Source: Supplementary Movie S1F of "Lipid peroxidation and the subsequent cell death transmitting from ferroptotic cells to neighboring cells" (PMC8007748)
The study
The authors use cultured mouse embryonic fibroblasts (MEFs) and NIH3T3 cells to ask how cells undergoing ferroptosis, an iron-dependent cell death involving lipid peroxidation, affect surrounding cells that were not themselves given the inducing drug.

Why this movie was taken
It is one of the erastin-treated cocultures in a set that also includes untreated controls. Wild-type MEFs were exposed to 10 µM erastin (a ferroptosis inducer) for 24 h. The medium was then exchanged to remove erastin, and MEFs from Kusabira Orange (KuO) mice, never directly exposed to the drug, were added with FITC-Annexin V. Single merged view: grey, oblique-contrast transmitted light; red, KuO, marking the added cells; green, FITC-Annexin V, used to assess cell death. Wild-type cells carry no red label. Imaging used a ×20 lens, began 1 h after KuO cells were added, and took one frame every 10 min for 15 h. The scale bar is unlabelled; it is probably 50 µm, as in the matching figure.

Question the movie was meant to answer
What happens over time to the wild-type and KuO cells, and is there any relation in position or timing between the two?

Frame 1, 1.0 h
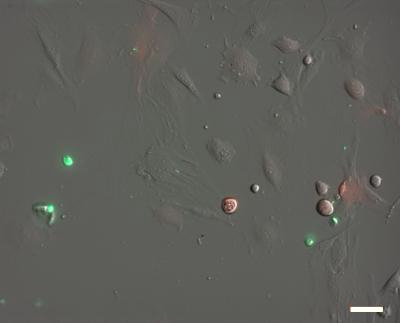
Two fibroblast populations share this dish: wild-type MEFs carrying a day of erastin damage, and KuO MEFs never directly given the drug. Fibroblasts normally attach through integrins and spread on actin-rich protrusions, while glutathione and GPX4 detoxify their membrane lipid peroxides. From other work, erastin blocks cystine import through system xc-, so glutathione falls and iron-driven peroxidation can spread until the plasma membrane fails. Washing out the drug does not instantly undo that state. The experiment asks whether the primed cells go on to die, and whether KuO neighbours then die near them and after them.

At 1 h, most unlabelled cells are still attached, flat or spindle-shaped and Annexin V-negative, so many have outlasted the exposure. Several KuO cells remain round, probably still settling, while others have already spread, one beside the rounded group and one among the wild-type processes. KuO intensity varies, so the faintest cells are hard to assign. Annexin V marks only a few compact bodies and fragments, probably cells or remnants that died earlier. It reports accessible phosphatidylserine, either flipped outward or reached through a ruptured membrane, so it cannot by itself separate apoptosis from ferroptosis. No order of death can be read yet.

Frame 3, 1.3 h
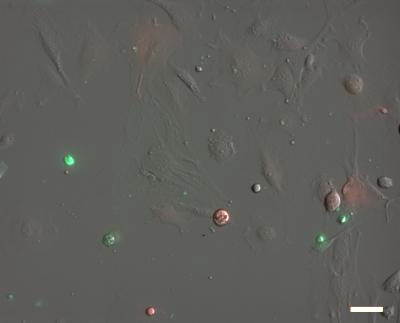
Attachment and spreading dominate this interval. The small compact cell touching the rounded KuO cell flattens into a thin sheet within 20 min, two compact cells among the upper wild-type processes lose their bright edges as they flatten, and the spiky-edged cell near them thins out. The spread KuO cell near the top widens into a broad fan. This is probably integrin engagement driving actin-based lamellipodia, and it argues against early membrane failure in these cells. Because such spreading suits freshly plated cells, some pale cells I grouped with the erastin survivors may be added MEFs with weak KuO.

Other KuO cells stay round: the bright granular one shifts position without spreading, so it is poorly anchored and possibly unhealthy, yet Annexin V-negative.

The Annexin V-marked remnants are largely loose. One on the left disappears, and a granular positive body appears where no cell stood, so it probably drifted in. No attached cell visibly becomes positive, so no spread of death can be inferred.

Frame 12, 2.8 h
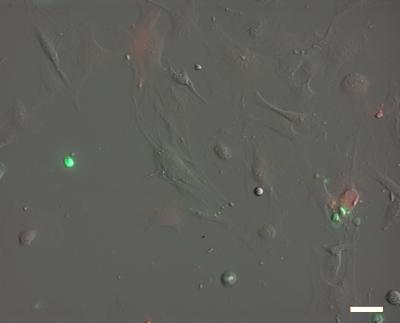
Settling is giving way to retraction in some cells. Two KuO cells I described as staying round were only slow: the oval one beside the large KuO cell stretches into a spindle by 1.7 h, and the pale one at upper right flattens. The bright granular KuO cell moves onto a wild-type cell, then is gone by 2.3 h, so it probably floated off.

The large KuO cell, still broad at 2.0 h, draws in and is compact by 2.7 h, against a cluster of Annexin V-positive bodies already there. Its main body stays Annexin V-negative. Early injury, actomyosin contraction during movement, or uptake of the remnants could all explain this, so proximity alone does not show transmitted death. The thin KuO cell farther right also collapses into a small, irregular body, perhaps dying.

Among unlabelled cells, the central granular one shrinks, and the large one beside it narrows, leaving beaded retraction fibres; neither gains clear Annexin V over its body.

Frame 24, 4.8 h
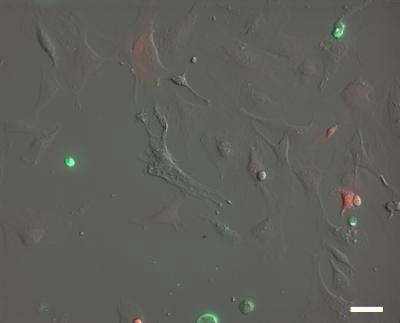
Death and recovery now run side by side. At upper right a compact, bright unlabelled body settles by 3.0 h where none lay at 2.8 h. It is Annexin V-negative until 3.3 h, labels faintly by 3.5 h and strongly by 3.8 h. This is the first conversion seen in view. Phosphatidylserine became accessible within tens of minutes, but in a body that had already come loose, and flipping cannot be told from rupture.

The small KuO cell I called perhaps dying re-extends by 3.2 h, shortens and moves leftward, so its collapse was probably part of migration. The large KuO cell narrows, and the two adjoining Annexin V-positive bodies part. One overlaps the cell at 4.0 h, lies within its outline as round inclusions at 4.2-4.5 h, and bulges from its edge, paler, by 4.8 h. The other stays outside and moves onto a granular unlabelled cell below. That favours uptake of one dead body by a KuO cell still putting out projections, though overlap alone does not prove engulfment.

The large central unlabelled cell has lost its broad sheet by 4.0 h, leaving knobbed retraction fibres, which suggests failing adhesion or strong contraction; it remains Annexin V-negative. No KuO cell death yet follows a neighbour's.

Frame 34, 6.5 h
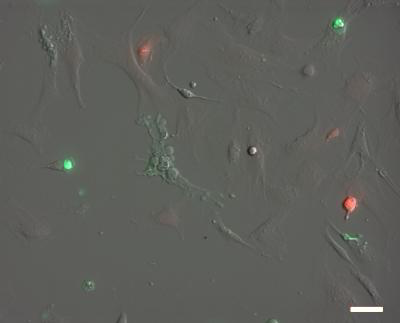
The first clear death of an attached cell comes in the central unlabelled cell, probably an erastin-primed wild-type MEF. Its early sheet loss and knobbed fibres now look like a prelude: round balloons rise from its body by 5.7 h, and weak Annexin V appears around 6.0 h, spreading over body and fibres by 6.5 h. Swelling before labelling in a cell still anchored fits ferroptotic membrane failure, with Annexin V probably reaching inner-leaflet phosphatidylserine, though the label cannot prove rupture.

At upper left, an unlabelled spindle collapses into a beaded strand between 6.2 and 6.5 h, after its neighbour turned granular at 5.7 h, and shows a first trace of Annexin V by 6.5 h.

The large KuO cell folds around the adjoining body by 5.3 h, and the body is no longer separate by 5.7 h as the cell rounds up with a thin tail, Annexin V-negative. This strengthens uptake, but injury remains possible. Meanwhile the second remnant is repeatedly stretched beside the granular unlabelled cell below, probably pulled by living processes.

The fan-shaped KuO cell draws in from 5.7-6.0 h, just as the balloons rise; its edge had lain about 30 µm from the dying cell's fibres (if the bar is 50 µm). A large spindle slides along the same edge, so contact with that cell could also explain it. The pale KuO cell below compacts by 6.5 h. Both stay Annexin V-negative, so transmitted death is not shown.

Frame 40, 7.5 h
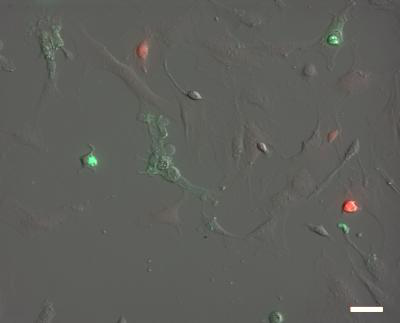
Membrane failure now reaches the upper-left pair, while cells elsewhere stay motile. The beaded strand's faint Annexin V strengthens from 6.7 h, and by 7.0 h label also overlies the granular upper end of its neighbour, which carries a faint KuO-like tint. The neighbour withdraws its long tail between 7.0 and 7.5 h, and the two become one granular, weakly labelled mass whose signals are hard to separate. Their near-synchrony could mean damage passing between them, but shared erastin priming, or dead membrane lying over the neighbour, explains it equally well.

The central dead cell keeps its balloons and fibres almost fixed in place while its label strengthens. With no further contraction or breakup into apoptotic bodies, this fits a necrotic end such as ferroptosis better than classical apoptosis.

On the left, a small unlabelled cell retracts its tail, moves inward and extends new processes, carrying the bright Annexin V-positive body. That label therefore probably marks attached or engulfed remains rather than the carrier's own death.

The pale KuO cell beneath the dead cell spreads again, so its compaction was reversible. The fan-shaped KuO cell narrows and the large one stays compact; both remain Annexin V-negative, so KuO death is still not seen.

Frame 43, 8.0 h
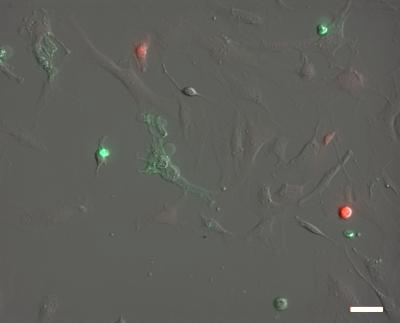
Attached cells keep moving and even recovering around the dead ones. The upper-left pair seems to part in fate: by 7.8-8.0 h a pale, granular sheet with a faint KuO-like tint spreads from the top of the mass, with Annexin V confined mainly to the strand and folds below. One partner is probably still alive, perhaps crawling off its neighbour's remains. If so, a cell lay against another as its membrane failed and was not quickly killed. At the left edge another Annexin V-positive body comes into view by 7.7 h beside a spindle that keeps moving its process.

At upper right, the bright Annexin V-positive body separates from the spindle that seemed labelled, and the spindle's glow fades. The body was probably a dead remnant attached to a living cell. The small left-hand cell likewise keeps remodelling its processes while carrying its labelled cargo.

The large KuO cell loses its angular outline, shows small knobs at 7.8 h and is a smooth sphere by 8.0 h. Mitotic rounding, detachment or early death could each explain this. It remains Annexin V-negative, as do the other clear KuO cells, so contact with Annexin V-positive remains still has no demonstrated lethal effect.

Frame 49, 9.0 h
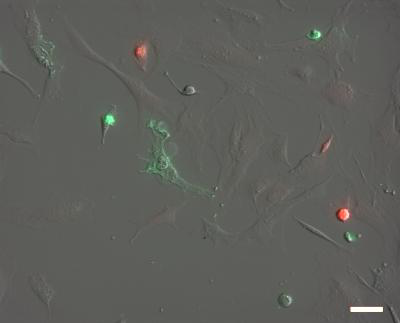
Migration, rather than new death, dominates this hour. The small left-hand cell crawls steadily past the dead central cell with its Annexin V-positive cargo. Its tail lengthens until about 8.5 h, then retracts by 9.0 h, showing working adhesion turnover and contractility. This strengthens the view that the label marks carried remains.

The pale KuO cell beneath the dead cell extends a long process by 8.8 h, and the small KuO cell at right stretches into a spindle, so both remain active. The large KuO cell stays a single sphere, roughened by 9.0 h. An hour without division weakens mitotic rounding, favouring detachment or injury, but it is still Annexin V-negative.

The dead cell's framework barely moves, though its lower balloon flattens. At upper left, thin protrusions fan out below the labelled strand while the pale sheet above narrows, consistent with a surviving partner. At upper right, the Annexin V-positive body moves farther from the spindle, now a sheet bearing faint puncta: residual debris or early damage. No KuO death follows yet.

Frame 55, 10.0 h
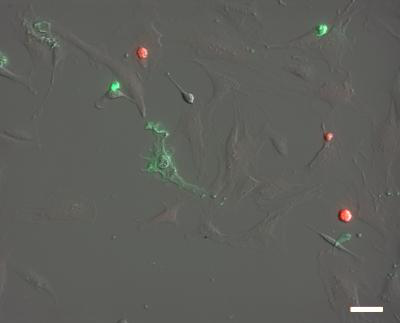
Several KuO cells now contract, while unlabelled cells keep handling dead material. The fan-shaped KuO cell gradually draws its body into a compact ball by 10.0 h. The small KuO cell at right shortens from about 9.5 h and is a bead by 9.8 h, still held by thin processes. With the large KuO sphere, that makes three compact KuO cells, all Annexin V-negative. Shared stress could drive this, but this small cell has recovered from collapse before, so it is not yet death.

The small left-hand cell retracts its tail by 9.5 h, then sends out two opposing processes, one reaching the large spindle, while its labelled cargo stays to one side. This further supports a living carrier. Below the large KuO sphere, the Annexin V-positive remnant suddenly lies stretched against an unlabelled spindle at 9.8 h, perhaps captured or pulled.

The central dead cell's remaining balloon fades, suggesting collapse or detachment. At upper left, the labelled material shifts upward as a pale process lengthens below, probably a survivor moving debris.

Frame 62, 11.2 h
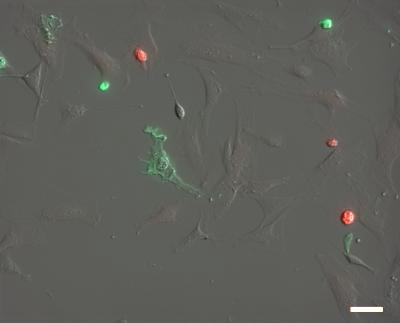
A living cell sheds its dead cargo here, while the compact KuO cells begin to look less healthy. By 10.2 h the small left-hand cell has pulled away from the bright Annexin V-positive body, then flattens into a granular sheet and crawls outward, its tail drawn into a thin thread by 10.7 h. It stays Annexin V-negative, so the label marked a remnant stuck to its surface; the engulfment I had allowed for now looks unlikely. The body stays behind, and the large spindle, withdrawing its tip, ends up beside it.

The large KuO sphere becomes coarsely patchy by 11.2 h, with dark inclusions suggesting vacuolation. The small KuO cell loses its upper process and turns lumpy, nearly separated from its remaining one. The fan-shaped KuO cell shows small projections, then elongates slightly. These changes fit progressive injury in the first two, but none has gained Annexin V, so death is unproven.

The central dead cell stays essentially fixed, as expected of an inert remnant.

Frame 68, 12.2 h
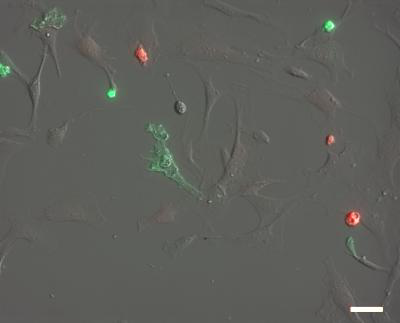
Surviving unlabelled cells keep crawling and pulling on dead material, while the compact KuO cells look increasingly unwell. The large spindle barely moves its neighbouring Annexin V-positive body until about 11.8 h, then extends a process that ends at it, and by 12.2 h the body has shifted outward with the tip. This shows adhesion to the remnant, not clear uptake. The small left-hand cell, now free of that cargo, contracts by 11.7 h, spreads a rounded front by 12.0 h and moves on, so carrying it did no visible lasting harm. At the left, another unlabelled cell stretches between a labelled body at the field edge and the upper-left dead mass, and also stays Annexin V-negative.

The large KuO sphere's dark inclusions become larger and sharper, and its area is by now roughly a quarter to a third greater than at 10.0 h, with its total KuO nearly unchanged. This supports vacuolation with swelling, without gross leakage. The small KuO cell shrinks to a narrow bead, while the process beneath it branches independently; I probably misassigned that process, which may belong to an unlabelled cell. The fan-shaped KuO cell stays compact and spiky. All three remain Annexin V-negative.

Just above the dead central cell, an unlabelled, tailed cell rounds from a teardrop into a granular ball, also Annexin V-negative: a possible next death, or simply detachment.

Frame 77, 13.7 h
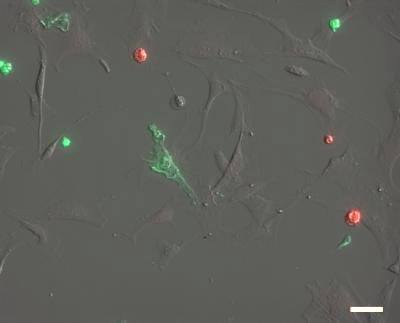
Several living cells let go of dead material in this interval, and one rounded cell shows a warning sign of death. The large spindle loses its grip on the bright Annexin V-positive body by 12.7 h and retracts its tail as its body spreads. The freed body shifts tens of micrometres between frames, so it is drifting, and its return to the small left-hand cell by 13.7 h may be a chance contact. Below the large KuO sphere, an unlabelled spindle also withdraws from its labelled remnant by 12.7 h and pulls back to the field edge, Annexin V-negative; the released remnant has recoiled by 13.5 h, as if it had been under tension.

The granular ball above the dead cell begins to show a pale rim around 13.3 h and carries a clear balloon by 13.7 h. The central cell swelled similarly before labelling, so membrane failure may be near, though this cell is still Annexin V-negative.

The fan-shaped KuO cell goes from spiky to spherical, probably losing its remaining adhesions. The large KuO sphere stops enlarging by about 13.0 h, after its area has grown by around 40% since 10.0 h. All three compact KuO cells remain Annexin V-negative. The large spindle has a faint KuO-like tint, so my calling it unlabelled is uncertain.

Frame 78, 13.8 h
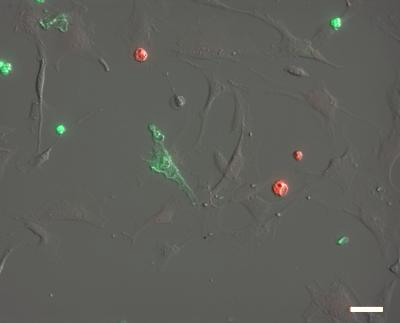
Two compact KuO cells lose their last hold on the dish. Within one 10-min frame the large vacuolated sphere lies over 100 µm from its old place, and the small bead has moved roughly 50 µm (if the bar is 50 µm). Fibroblasts crawl only around a micrometre per minute, so these cells were probably carried by fluid after their adhesions failed. Both let go in the same frame although they sat over 100 µm apart, while attached cells keep their places. A shared fluid disturbance probably freed two already weakly held cells, so the moment of detachment dates the flow rather than their injury. The spindle beside the large sphere stays put, its process now visible where the sphere sat. The large cell shows one sharp, round dark inclusion, consistent with advancing vacuolation, yet both remain Annexin V-negative: they are detached and probably injured, but not shown to be dead. From here their position says nothing about which neighbours affected them.

The fan-shaped KuO cell, now spherical, stays in place. The granular ball above the dead cell keeps its balloon without gaining Annexin V, so membrane failure there remains only a possibility. The small left-hand cell contracts as the loose Annexin V-positive body drifts away, supporting chance contact.

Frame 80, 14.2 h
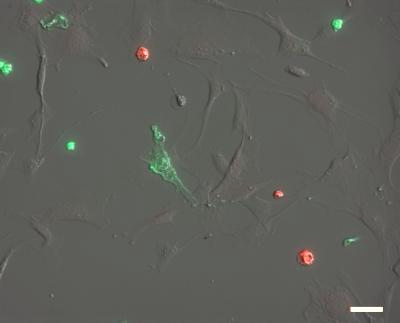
Fluid, rather than cell crawling, keeps moving the detached KuO cells, while attached fibroblasts go on spreading. The large vacuolated KuO cell shifts about 100 µm by 14.0 h, then roughly 20 µm back by 14.2 h, while the small one drifts 30-40 µm in each frame (if the bar is 50 µm). The large cell's margin becomes rough and knobbed around a broad, ring-like inclusion, suggesting surface blebbing and worsening injury. Neither gains clear Annexin V over its body, so death remains unproven. The fan-shaped KuO cell stays nearly in place, also negative.

The small left-hand cell flattens again by 14.2 h, so its contraction was reversible. The loose Annexin V-positive body pauses until 14.0 h, then moves away, so it may have been briefly caught on that cell's thin tail.

The granular ball above the dead cell becomes more compact and its balloon less distinct, without labelling. That ballooning has therefore not led to membrane failure as quickly as in the central cell, and may not do so.

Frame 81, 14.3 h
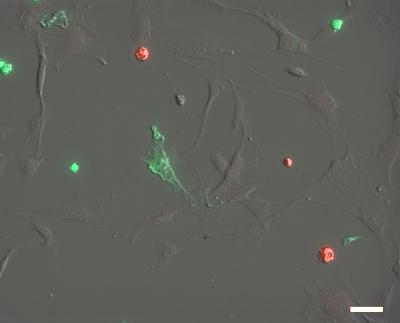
Fluid still carries the detached KuO cells, and their drift creates new neighbour pairings that say nothing about cause. In 10 min the small KuO cell moves roughly 50 µm and the large one about 30 µm in a different direction (if the bar is 50 µm), while the loose Annexin V-positive body takes a third path. Local currents or rolling could explain this better than crawling. The large cell now lies near a stationary Annexin V-positive remnant, but it was rounded and vacuolated before it arrived, so that remnant's present closeness cannot explain its injury. It keeps its ring-like inclusion and knobbed margin. All three compact KuO cells remain Annexin V-negative.

Beside the dead central cell, the faintly tinted attached cell draws its pointed edge into a forked, thickened ridge, probably local lamella retraction. The granular ball above stays on its thin tether and unlabelled, which argues against complete detachment.

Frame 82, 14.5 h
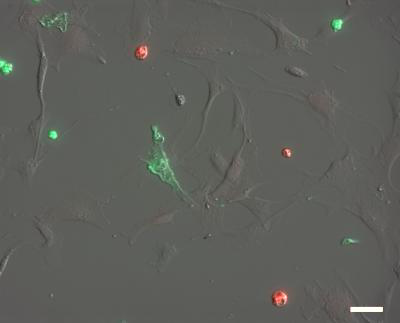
Attached fibroblasts keep retracting processes, while fluid still moves the loose cells and remains. The upper-right spindle shortens the long process on its lower side, leaving a short fragment where the tip had been. This is probably adhesion release with contraction, a sign that the cell remains active. Its faint Annexin V puncta are no longer clear, which favours surface debris over early damage. On the left, most of a long, thin process also disappears, and the loose Annexin V-positive body comes to lie near a remaining segment, perhaps briefly snagged.

The large KuO cell drifts nearly 100 µm away from the Annexin V-positive remnant, while the small one moves only about 15 µm (if the bar is 50 µm), so their closeness to remains was transient. The large cell keeps its vacuole-like inclusions, and all three compact KuO cells stay Annexin V-negative: injury without demonstrated death. The granular ball is unchanged, so its earlier ballooning has still not ended in labelling.

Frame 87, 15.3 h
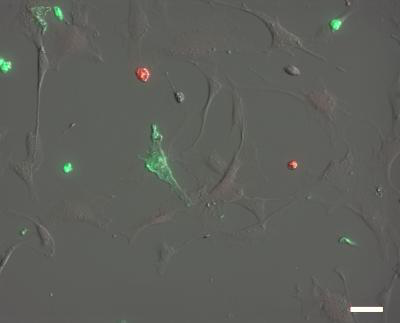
The third compact KuO cell, the once fan-shaped one, now loses its hold. It keeps its place through 15.2 h, then shifts about 35 µm in one 10-min frame (if the bar is 50 µm), too fast for crawling, so its last adhesions have probably failed. Its body is knobbed and patchy, which suggests injury, but it is still Annexin V-negative. The large KuO cell drifts out of view after 14.7 h, so its fate stays unknown, and the small one drifts away and back, still negative.

Annexin V-positive remains are also mobile. A body enters beside the upper-left pair by 15.2 h, so this is arrival, not a new death.

Attached cells, including several with faint KuO-like tint, stay spread and unlabelled, and the upper-right spindle re-extends its lower process, confirming its retraction was reversible. On the left, the isolated thin thread recoils into a short fragment, probably a tail left behind under tension. The loose body leaves it after 14.8 h, so any snag was brief.

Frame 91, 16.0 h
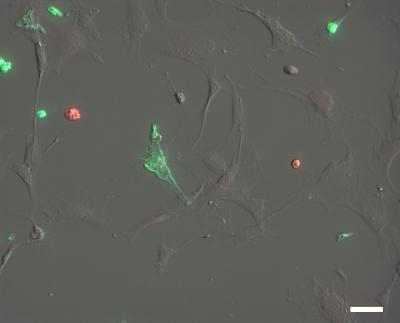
Fibroblasts end the recording mostly attached and Annexin V-negative, with one new warning sign. At lower left, an unlabelled spindle draws its body in from 15.5 h and by 15.8 h is a granular, knobbed ball on thin retraction fibres. Strong contraction, mitotic rounding or early injury would all fit. A small Annexin V-positive fragment that had drifted in lies against the cell in the frame when it draws in, but it could have been brought closer by the same contraction, and other cells here have touched such remains and survived.

The once fan-shaped KuO cell drifts roughly 50-70 µm per frame until 15.7 h (if the bar is 50 µm), then slows beside the loose Annexin V-positive body, which has lodged against a spindle's thin process since 15.7 h. This closeness came after the cell's rounding, so it cannot explain its injury. The small KuO bead drifts away and back. A KuO sphere appears briefly at the field edge at 15.8 h, possibly the lost large one.

Both KuO cells still in view and the granular ball remain Annexin V-negative. Death is clearest in the central unlabelled cell; transmitted KuO death is not demonstrated in this field.

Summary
Erastin blocks cystine uptake, and in other MEFs that block and the glutathione loss lasted 24 h after washout [PMC5772355], so lipid peroxidation can persist here until the plasma membrane fails. Most fibroblasts nevertheless stayed attached, spread and crawled throughout, so the primed population died unevenly. Added KuO cells were still settling at 1.0-1.7 h. The clearest death was in a central unlabelled cell, probably an erastin-primed wild-type MEF: its sheet was lost by 4.0 h, balloons rose by 5.7 h, and Annexin V spread over it between 6.0 and 6.5 h. That order fits ferroptosis, but the label cannot separate rupture from phosphatidylserine flipping. A second unlabelled cell, at upper left, collapsed at 6.2-6.5 h and labelled weakly from about 6.5 h; its neighbour probably survived. The three clearest spread KuO cells followed a different course. The large one, which probably took up an Annexin V-positive body at 4.0-5.7 h, was spherical by 8.0 h and vacuolated by 11.2-12.2 h; the small one beaded at 9.8 h, and the fan-shaped one compacted by 10.0 h. All detached between 13.8 and 15.3 h without clear Annexin V, so they were probably injured but not demonstrably dead.

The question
This movie answers partly. It shows wild-type death (5.7-7.0 h) and, later, KuO rounding and detachment (8.0-15.3 h), but no clear KuO cell became Annexin V-positive. Position and timing give mixed evidence. The fan-shaped KuO cell, its edge about 30 µm from the central cell's fibres (if the bar is 50 µm), drew in from 5.7-6.0 h as that cell ballooned, and never spread again. This suits a local signal, but a spindle was also sliding along it. The large KuO cell lay beside Annexin V-positive remains from the start and contracted by 2.7 h, before the central death. Yet other cells, including faintly KuO-tinted ones near the dead cell, stayed spread to 16.0 h. Drift makes later pairings uninformative. Comparison strengthens the case for injury from the treated culture: KuO cells followed in two untreated cocultures of the set (S1A, S1B) stay attached and spread or elongated, whereas in two other treated ones (S1C, S1D) a KuO cell near Annexin V-positive cells rounds up and becomes patchy without labelling, as here. These are few cells, and they do not show whether contact or a shared medium is responsible. In other cultures ferroptosis passed between touching membranes, while transferred medium did not kill [PMC11947162]. Transmission is therefore plausible but not shown in this field.

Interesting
The central dead cell stayed anchored from 6.5 to 16.0 h, with strengthening Annexin V and no visible clearance. It could be a lasting source of oxidised lipid. I am confident it persisted, unsure of any effect. Imaging BODIPY-C11 oxidation in neighbours against distance, with and without liproxstatin-1, would test this.

The three KuO cells rounded hours before detaching, and kept their fluorescence without Annexin V. The large one grew by about 40% in area between 10 and 13 h with nearly constant total KuO, so it swelled or flattened without gross leakage, if the protein is freely soluble. Loss of adhesion may precede membrane failure. The large and small cells detached in the same 10 min, so fluid flow probably set that moment. The sequence is clear, the cause is not. Adding a membrane-impermeant DNA dye, recovering the floating cells for replating, and comparing ferrostatin-1 with a caspase inhibitor would help.

The small left-hand cell carried an Annexin V-positive body for hours, shed it by 10.2 h, and kept crawling, whereas the large KuO cell that probably took one up rounded soon after. Contact with remains therefore need not kill, perhaps because they were old or non-ferroptotic, or the carrier was well protected; uptake might differ from surface contact. I am fairly sure the carrier survived, but one cell of each kind proves nothing. Placing freshly ferroptotic or apoptotic bodies on control and GPX4-depleted cells, with uptake blocked or not, would test this.

